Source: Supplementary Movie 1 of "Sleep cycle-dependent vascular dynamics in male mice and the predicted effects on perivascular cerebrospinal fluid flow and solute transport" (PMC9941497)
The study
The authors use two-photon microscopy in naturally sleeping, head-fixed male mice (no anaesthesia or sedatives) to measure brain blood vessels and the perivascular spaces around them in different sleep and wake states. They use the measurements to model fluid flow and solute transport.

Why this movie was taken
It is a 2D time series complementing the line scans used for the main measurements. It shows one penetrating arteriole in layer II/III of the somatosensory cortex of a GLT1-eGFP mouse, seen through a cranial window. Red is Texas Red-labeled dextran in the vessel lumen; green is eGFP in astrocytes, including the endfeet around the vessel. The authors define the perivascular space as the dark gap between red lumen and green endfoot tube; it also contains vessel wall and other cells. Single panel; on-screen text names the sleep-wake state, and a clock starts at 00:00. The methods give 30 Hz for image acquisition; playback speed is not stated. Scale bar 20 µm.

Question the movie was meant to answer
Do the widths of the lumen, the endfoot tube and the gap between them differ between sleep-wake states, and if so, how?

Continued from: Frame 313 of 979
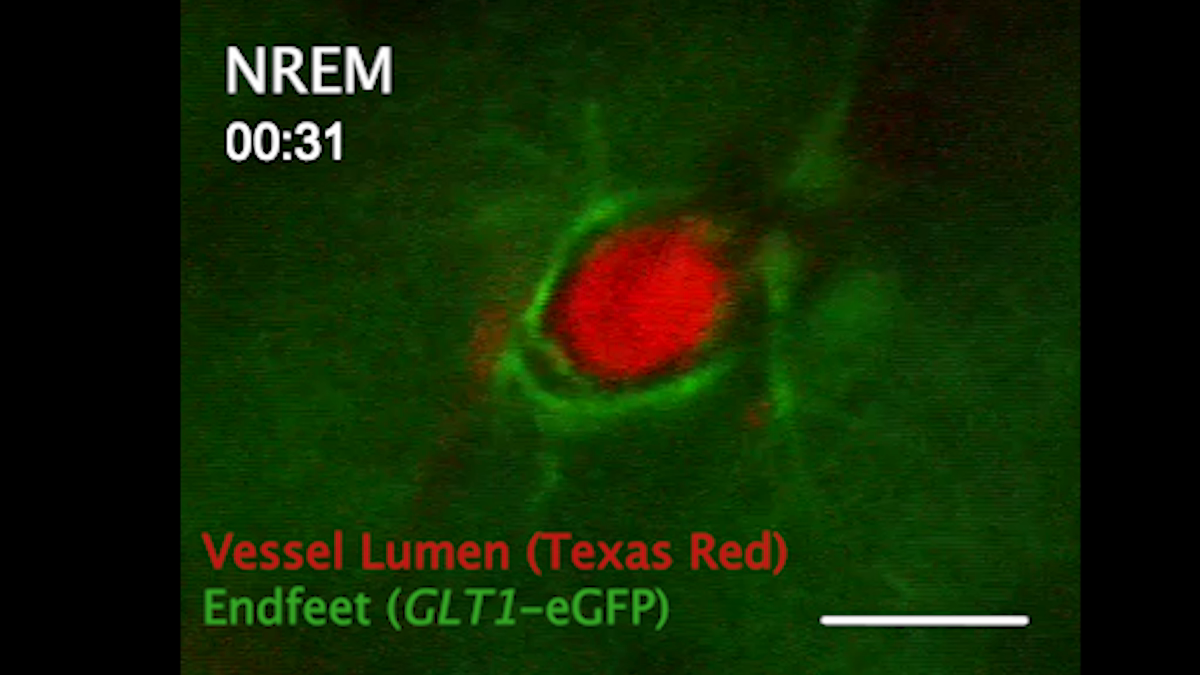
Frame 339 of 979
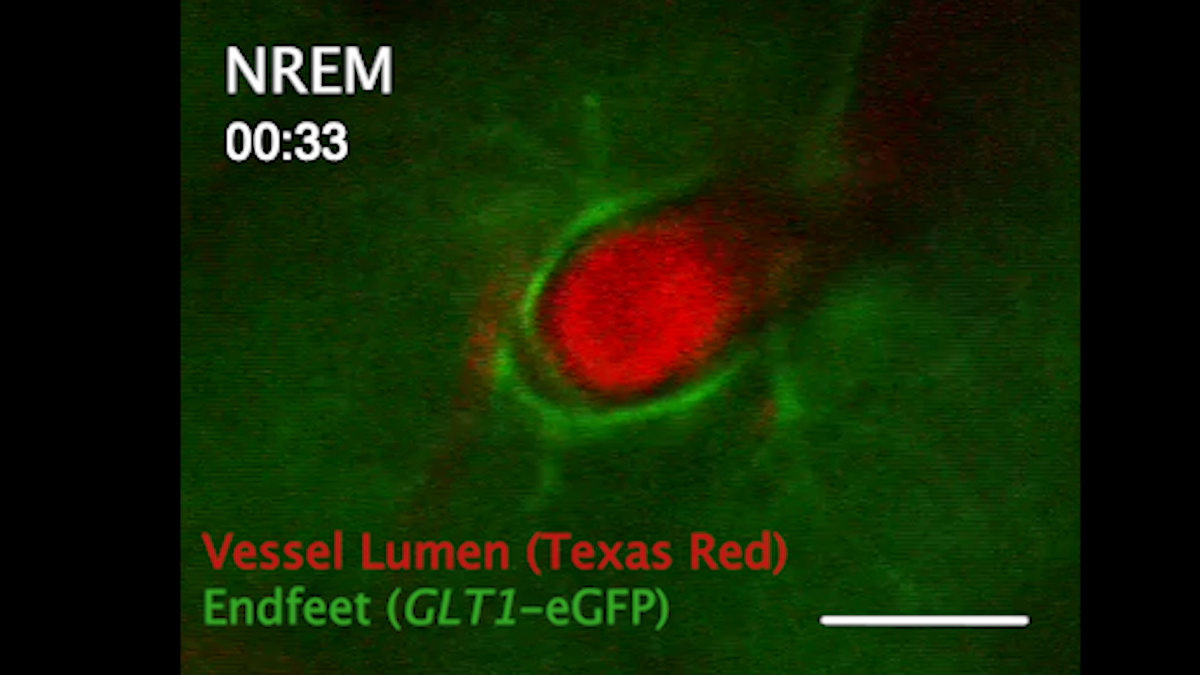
The arteriole is starting to dilate again in NREM, this time over about two seconds, a pace that fits relaxing smooth muscle. After remaining narrow at 31–32 s, the dextran-filled lumen widens on both axes: the short axis from about 13 to 14.5 µm and the long axis from about 16 to 17.5 µm, with one brief dip at 33 s.

Depth shifts may still contribute, because the process opposite the well-defined flank fades and sharpens while dim dextran flickers along the slanting stretch. Yet the short axis stays wider than at 32 s when that process partly returns at 33 s, so focus alone does not explain the change well.

The endfeet below move outward by about 0.3–0.5 µm and those on the well-defined flank by about 0.5 µm, less than the lumen edge on either side. The gap therefore narrows by roughly 0.4 µm on the flank and 0.7 µm directly below. The response is the familiar mixture of a squeezed gap and a tube that gives way.

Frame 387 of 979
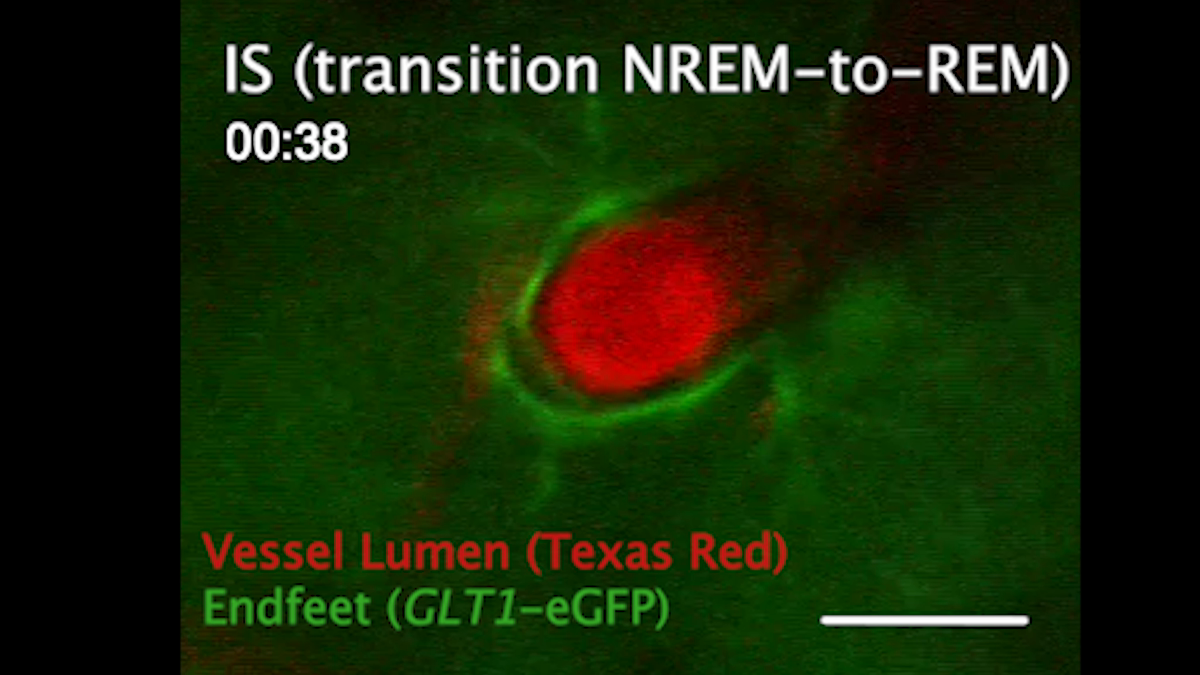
The arteriole goes on dilating through the last five seconds of NREM and enters the intermediate state (IS), the passage toward REM, without an abrupt change. Apart from a slight dip at about 35 s, the short axis of the dextran-filled lumen climbs from about 14.4 to 15.3 µm, to the top of its earlier NREM range. This steadier rise suggests that smooth muscle is relaxing with less re-contraction than before. The label has only just changed, so it cannot yet be tied to a vascular response.

By the end, the endfoot on the well-defined flank lies about 0.4 µm farther out and the lumen edge slightly more, so the gap there narrows only a little, to about 1.8 µm. The endfeet below shift outward by about 0.2 µm. The process opposite sharpens at about 35 s and then fades, so a depth shift could still account for some of this.

In other work, noradrenaline begins to fall about 40 s before REM (PMC9099715), and arterioles then dilate slowly over tens of seconds in REM (PMC7758068). If that holds here, the lumen should gradually exceed its NREM range.

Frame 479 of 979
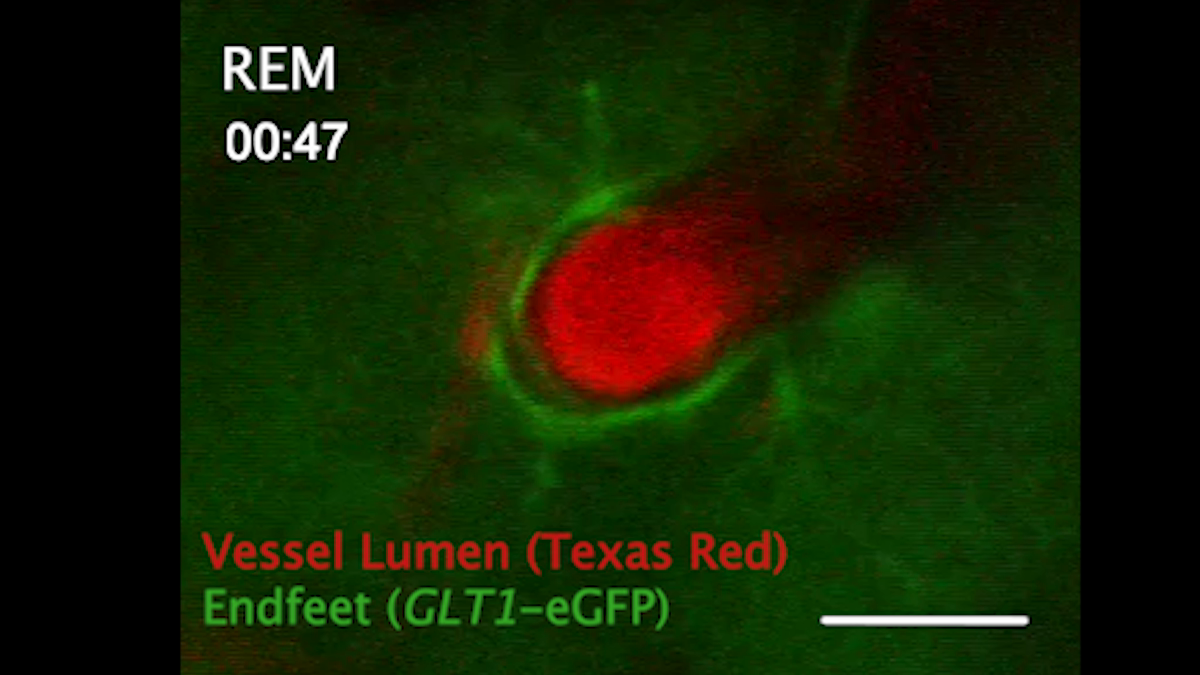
The arteriole dilates gradually through about nine seconds of the intermediate state and, by the first moment labelled REM, slightly exceeds its NREM range. The short axis of the dextran-filled lumen climbs from about 15.3 to 16.2 µm, against NREM peaks of about 15.5, and its profile area grows by about a tenth. The few-second swings of NREM shrink to about 0.5 µm, which suggests that smooth muscle relaxation is becoming more sustained. Declining noradrenaline could explain that, but it is not measured here.

The endfoot tube widens with the lumen by nearly 1 µm along this axis. On the well-defined flank the endfoot and the lumen edge move outward together by about 0.7–0.9 µm, so the gap stays thin at about 1.7 µm, and the endfeet below shift by only 0.1–0.3 µm. Part of this one-sidedness is a slow drift of the whole tissue toward that flank, about 0.3 µm over the interval; the widening of the tube is not, since drift cannot separate opposite borders.

The process opposite fades further and dim dextran spreads along the slanting stretch. That stretch may be dilating too, although a depth shift could look similar.

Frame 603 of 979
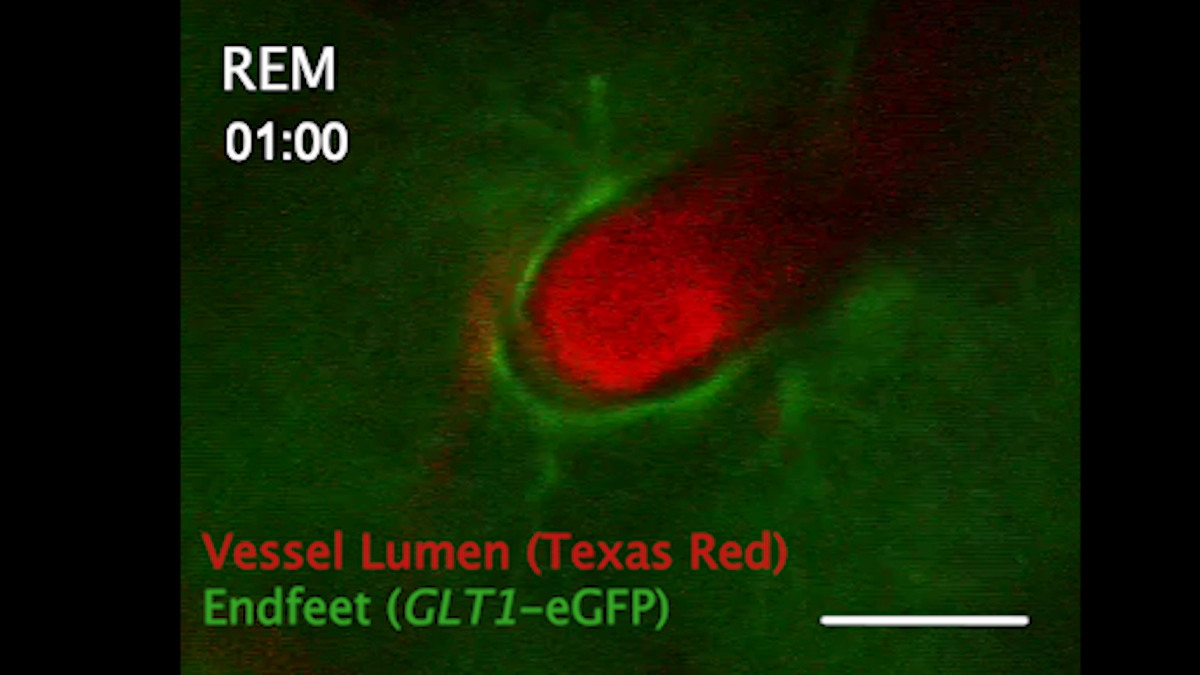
The arteriole reaches a wider calibre in its first 13 seconds of REM than in any earlier state, but does not hold it without a break. The short axis of the dextran-filled lumen peaks at about 16.4 µm near 52 s, falls back to about 15.4 µm at 57–59 s, and is near 16 µm again by 60 s. The dip is slower and much shallower than the constrictions of NREM, so smooth muscle probably stays largely relaxed and only briefly regains tone. Persistently low noradrenergic drive or REM-related neuronal activity could sustain the dilation; neither is measured here.

Dextran signal broadens and strengthens where the lumen joins the slanting stretch, and weakens during the dip. Because it follows the calibre, dilation of that stretch probably brings more plasma into the section, though a depth shift could contribute.

The endfoot on the well-defined flank moves outward with the lumen, close against it, and the gap there is only about 1.6 µm except during the dip, when it reopens slightly. The lower corner keeps a gap of about 3 µm. Meanwhile the whole tissue drifts toward the well-defined flank by a further 0.5 µm, which accounts for the slight inward shift of the lower endfeet.

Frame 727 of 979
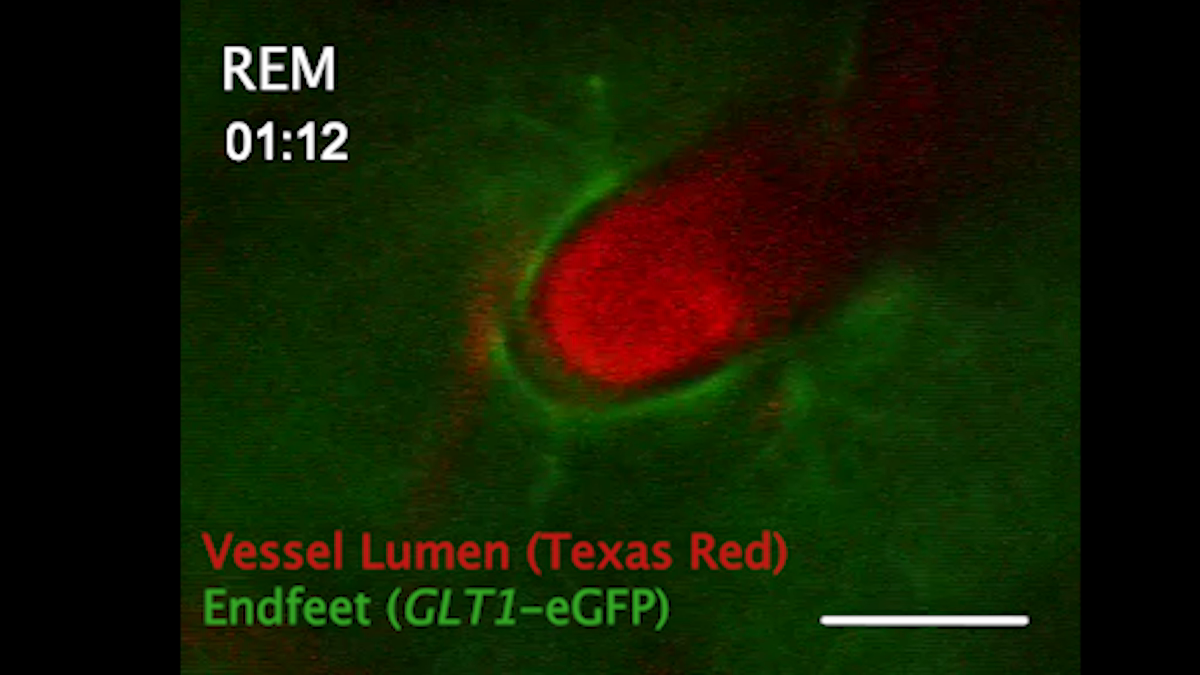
The arteriole sustains its REM dilation for another 12 seconds, so its smooth muscle probably remains relaxed without the re-constrictions seen in NREM. The short axis of the dextran-filled lumen stays at about 16–16.5 µm, while its profile lengthens a little along the slanting stretch and gains about a tenth in area. In other work, arterioles ramp up slowly over tens of seconds in REM (PMC7758068), and this vessel now fits that pattern: its profile is roughly 60% larger than in quiet wakefulness and a quarter larger than the widest NREM swing. Persistently low noradrenergic drive or REM-related neuronal activity could explain this, but calibre alone does not distinguish them.

The gap stays thin along the well-defined flank, at about 1.5 µm, and open at the lower corner, so this uneven arrangement persists. The endfoot tube is more than 2 µm wider along the short axis than in quiet wakefulness. Astrocytic processes above the vessel and on the far side are also displaced outward, by about 1 µm after allowing for a shared drift of the tissue, so the neuropil itself yields to the dilated vessel.

The eGFP and dextran signals have both dimmed gradually since NREM. More blood above the section, absorbing light, could do this, as could a shift in depth.

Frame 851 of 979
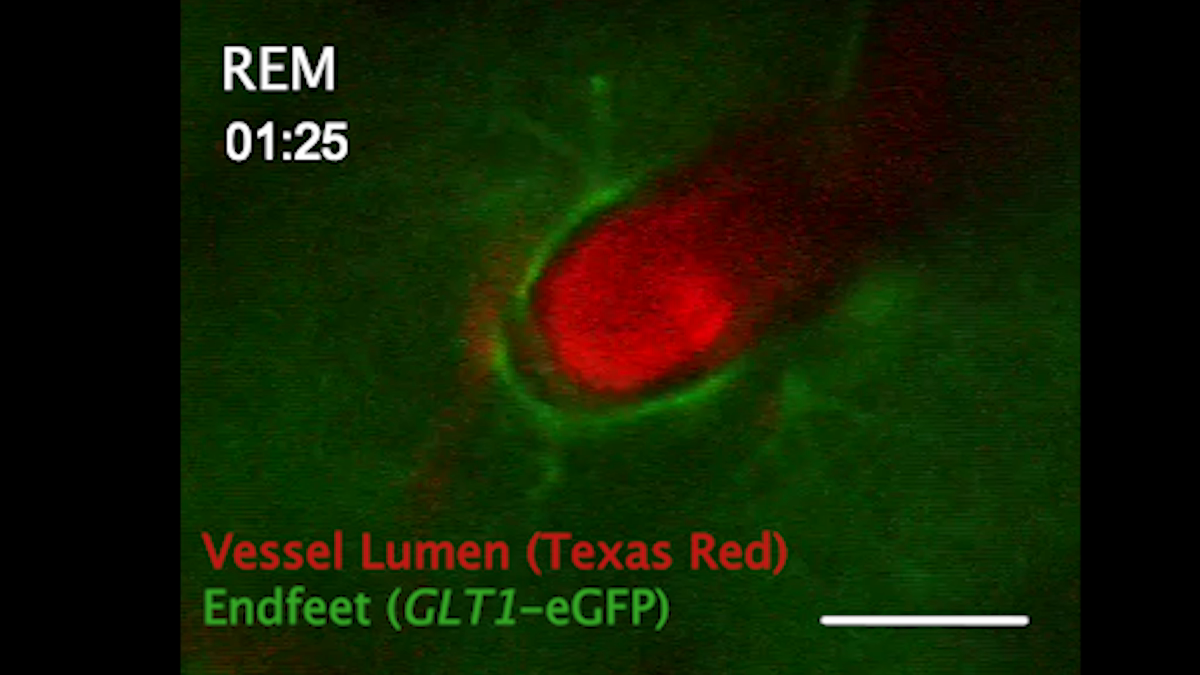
The arteriole stays wider than in quiet wakefulness for another 12 seconds of REM but briefly constricts twice. The short axis of the dextran-filled lumen falls from about 16.4 to 15 µm near 77 s, returns to about 16 µm by 78–79 s, and falls again to about 15.3 µm at 85 s. At each dip the profile loses about a sixth of its area yet remains as large as the widest NREM swings. Smooth muscle probably regains tone for a second or two before relaxing again; phasic neuronal or autonomic events in REM might cause that, but the movie does not report them.

At both dips the endfeet on the well-defined flank and above it move toward the vessel by up to about 0.5 µm, the lumen edge moves farther, and the gap on that flank opens from about 1.5 to 1.8–2 µm. At the first dip the lower corner closes in from the other side. Borders moving toward each other favour real constriction over sideways movement. Dextran in the slanting stretch dims and fine processes sharpen at the same time, so a small depth shift may add to it.

Between dips the lumen and endfoot tube return to the same lopsided arrangement, thin along the well-defined flank and open at the lower corner.

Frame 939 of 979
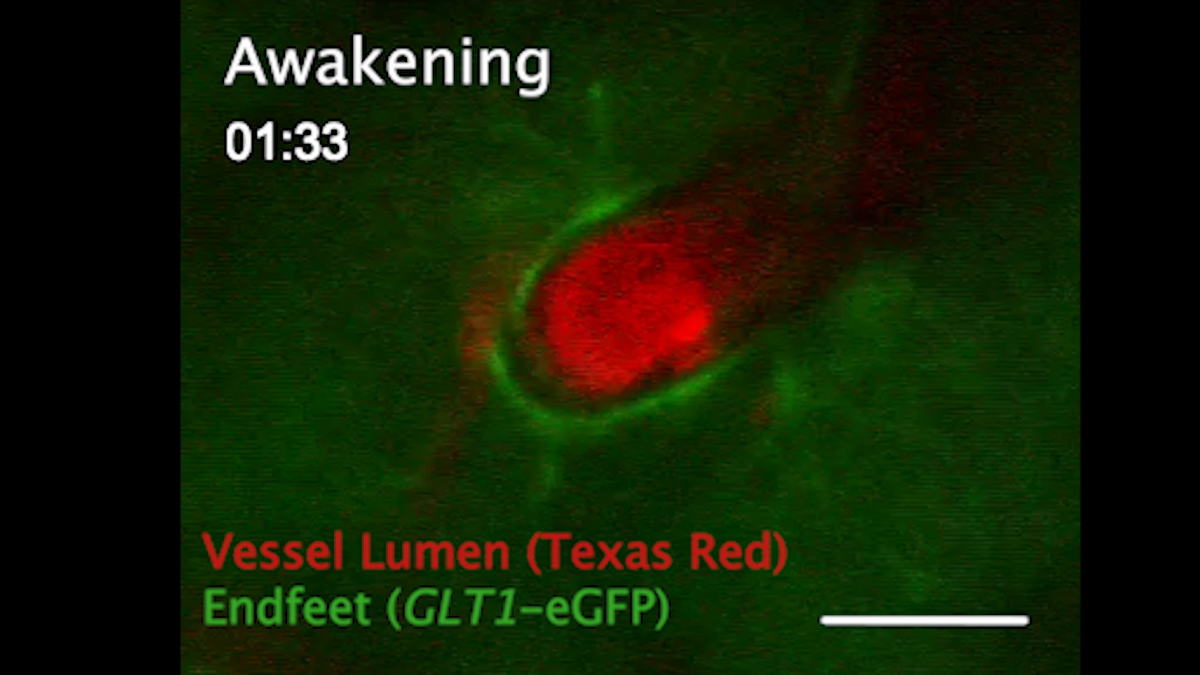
The arteriole constricts sharply just after the awakening label, probably as smooth muscle regains tone. After one more brief narrowing at about 88 s, the last five seconds of REM bring its widest calibre, with a lumen short axis of about 16.5 µm. The label changes near 92.6 s; the lumen is still wide for about another 0.4 s, then falls to about 14 µm in less than a second and loses almost a third of its profile area. In other work, arterioles constrict rapidly on waking from REM (PMC7758068) as locus coeruleus activity returns; noradrenaline is therefore a likely driver, but it is not measured here.

The endfeet on the well-defined flank and below move inward by about 0.5–0.8 µm, and those above settle toward the vessel farther still, but the lumen generally retreats more. The gap therefore reopens, from about 1.5 to 2.1 µm along that flank, where it was thin through most of REM, so that thin gap was at least partly held by dilation. Fluid could refill the space, though no tracer shows it.

The lower wall also begins to indent the lumen, perhaps a contracting smooth muscle cell or a buckling wall. Dextran in the slanting stretch dims and nearby processes shift, so movement on waking may exaggerate the narrowing. Borders closing in from both sides still favour real constriction, if it persists.

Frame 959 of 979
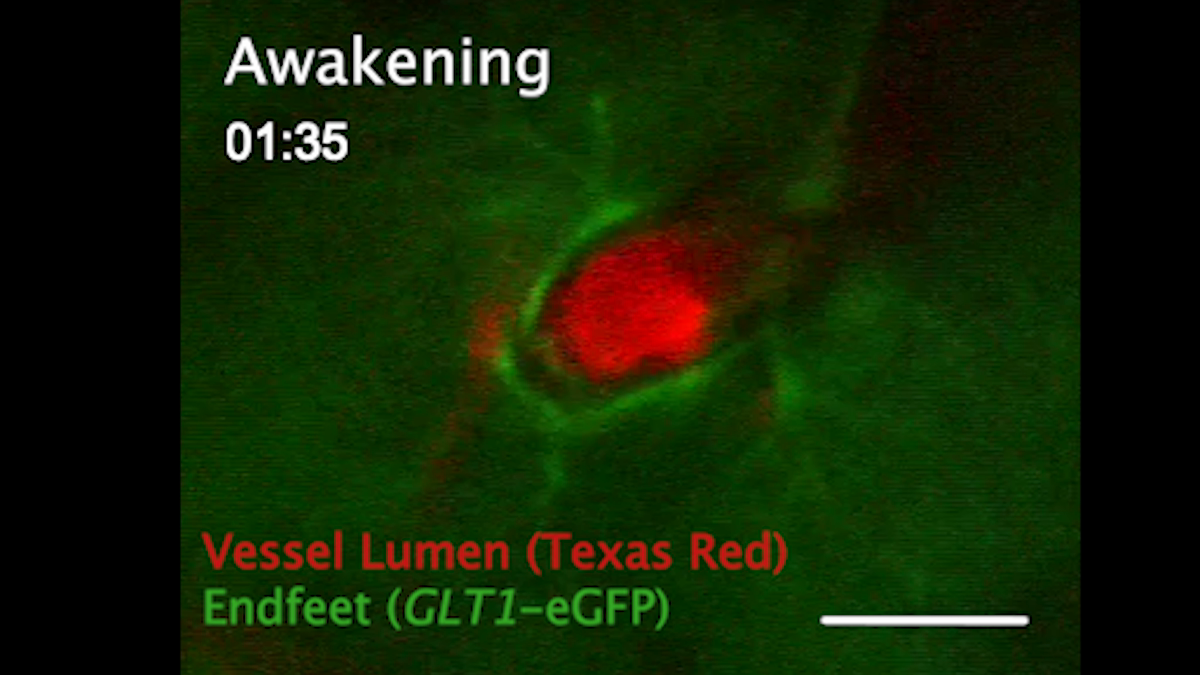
The arteriole keeps constricting after awakening, so smooth muscle is probably still gaining tone. Over about two seconds the short axis of the dextran-filled lumen shrinks progressively from about 14 to 12.7 µm, below its quiet-awake calibre and close to the deepest NREM constriction. The profile is now half its size in late REM. This persistence supports real constriction rather than a passing movement. A noradrenaline surge on waking is a likely driver, though it is not measured here.

The endfeet follow inward, by about 1 µm on the well-defined flank and by about 0.6 µm below. The lumen retreats farther, so the gap widens to about 2.7 µm along that flank and about 3.4 µm below. The tube thus lags behind the vessel, leaving space that fluid could enter, although some of it may be thickened, contracted wall. The lower wall now dents the lumen clearly, which fits contracted smooth muscle or a folded wall.

Faint eGFP signal also appears inside the gap, an astrocytic profile sharpens opposite, and the slanting stretch stays dim. Some depth shift may therefore accompany waking and makes the exact gap width uncertain.

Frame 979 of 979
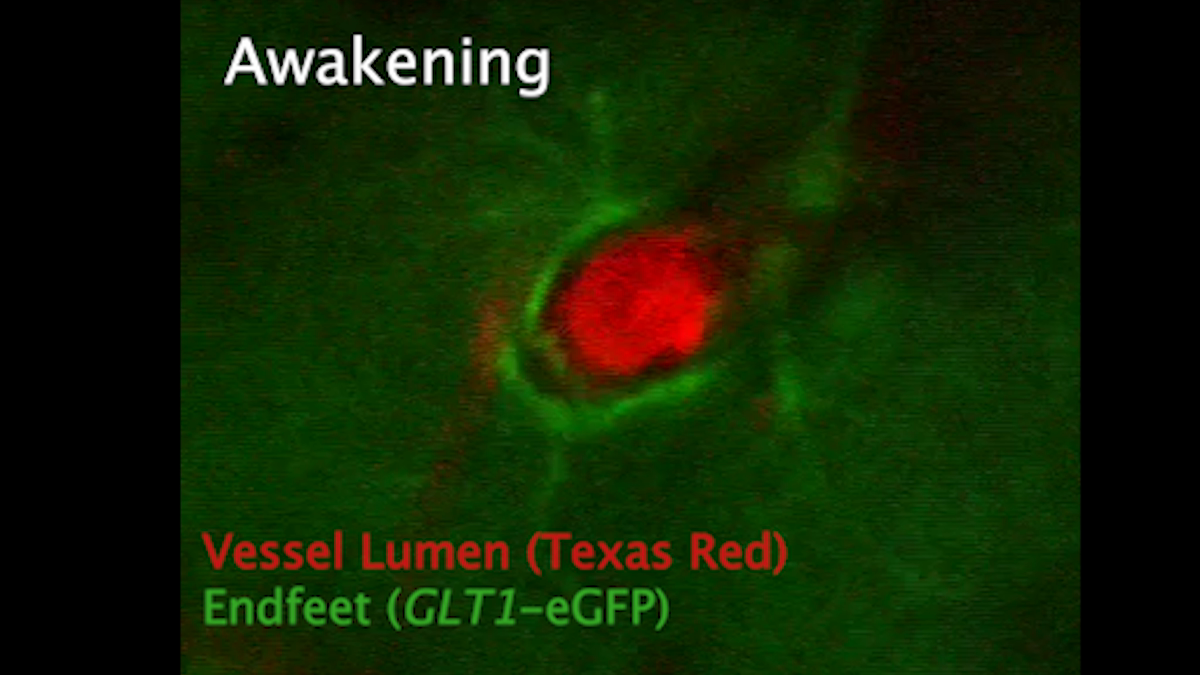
The arteriole nearly stops narrowing but stays constricted over these last two seconds, so its smooth muscle is probably holding the tone gained on waking. The short axis of the dextran-filled lumen settles at about 12–12.5 µm, the profile area hardly changes, and the lower wall still dents the lumen. The endfeet barely move, and the gap stays open at about 2.6 µm along the well-defined flank and more than 3 µm below. The tube has therefore not followed the lumen fully, though eGFP signal inside the gap shows that the space is not simply fluid.

Dextran in the slanting stretch stays dim as the process opposite sharpens almost to its quiet-awake brightness, so a depth shift may still add to the narrowing.

Across this one vessel, calibre swings in NREM, climbs through the intermediate state, is widest in REM with a thin gap along the well-defined flank, and after awakening falls below quiet wakefulness with a wide gap. The endfoot tube widens in REM and recoils only partly as fast as the lumen, so the gap on that flank varies inversely with calibre. The recording ends before showing whether calibre returns to the quiet-awake level.

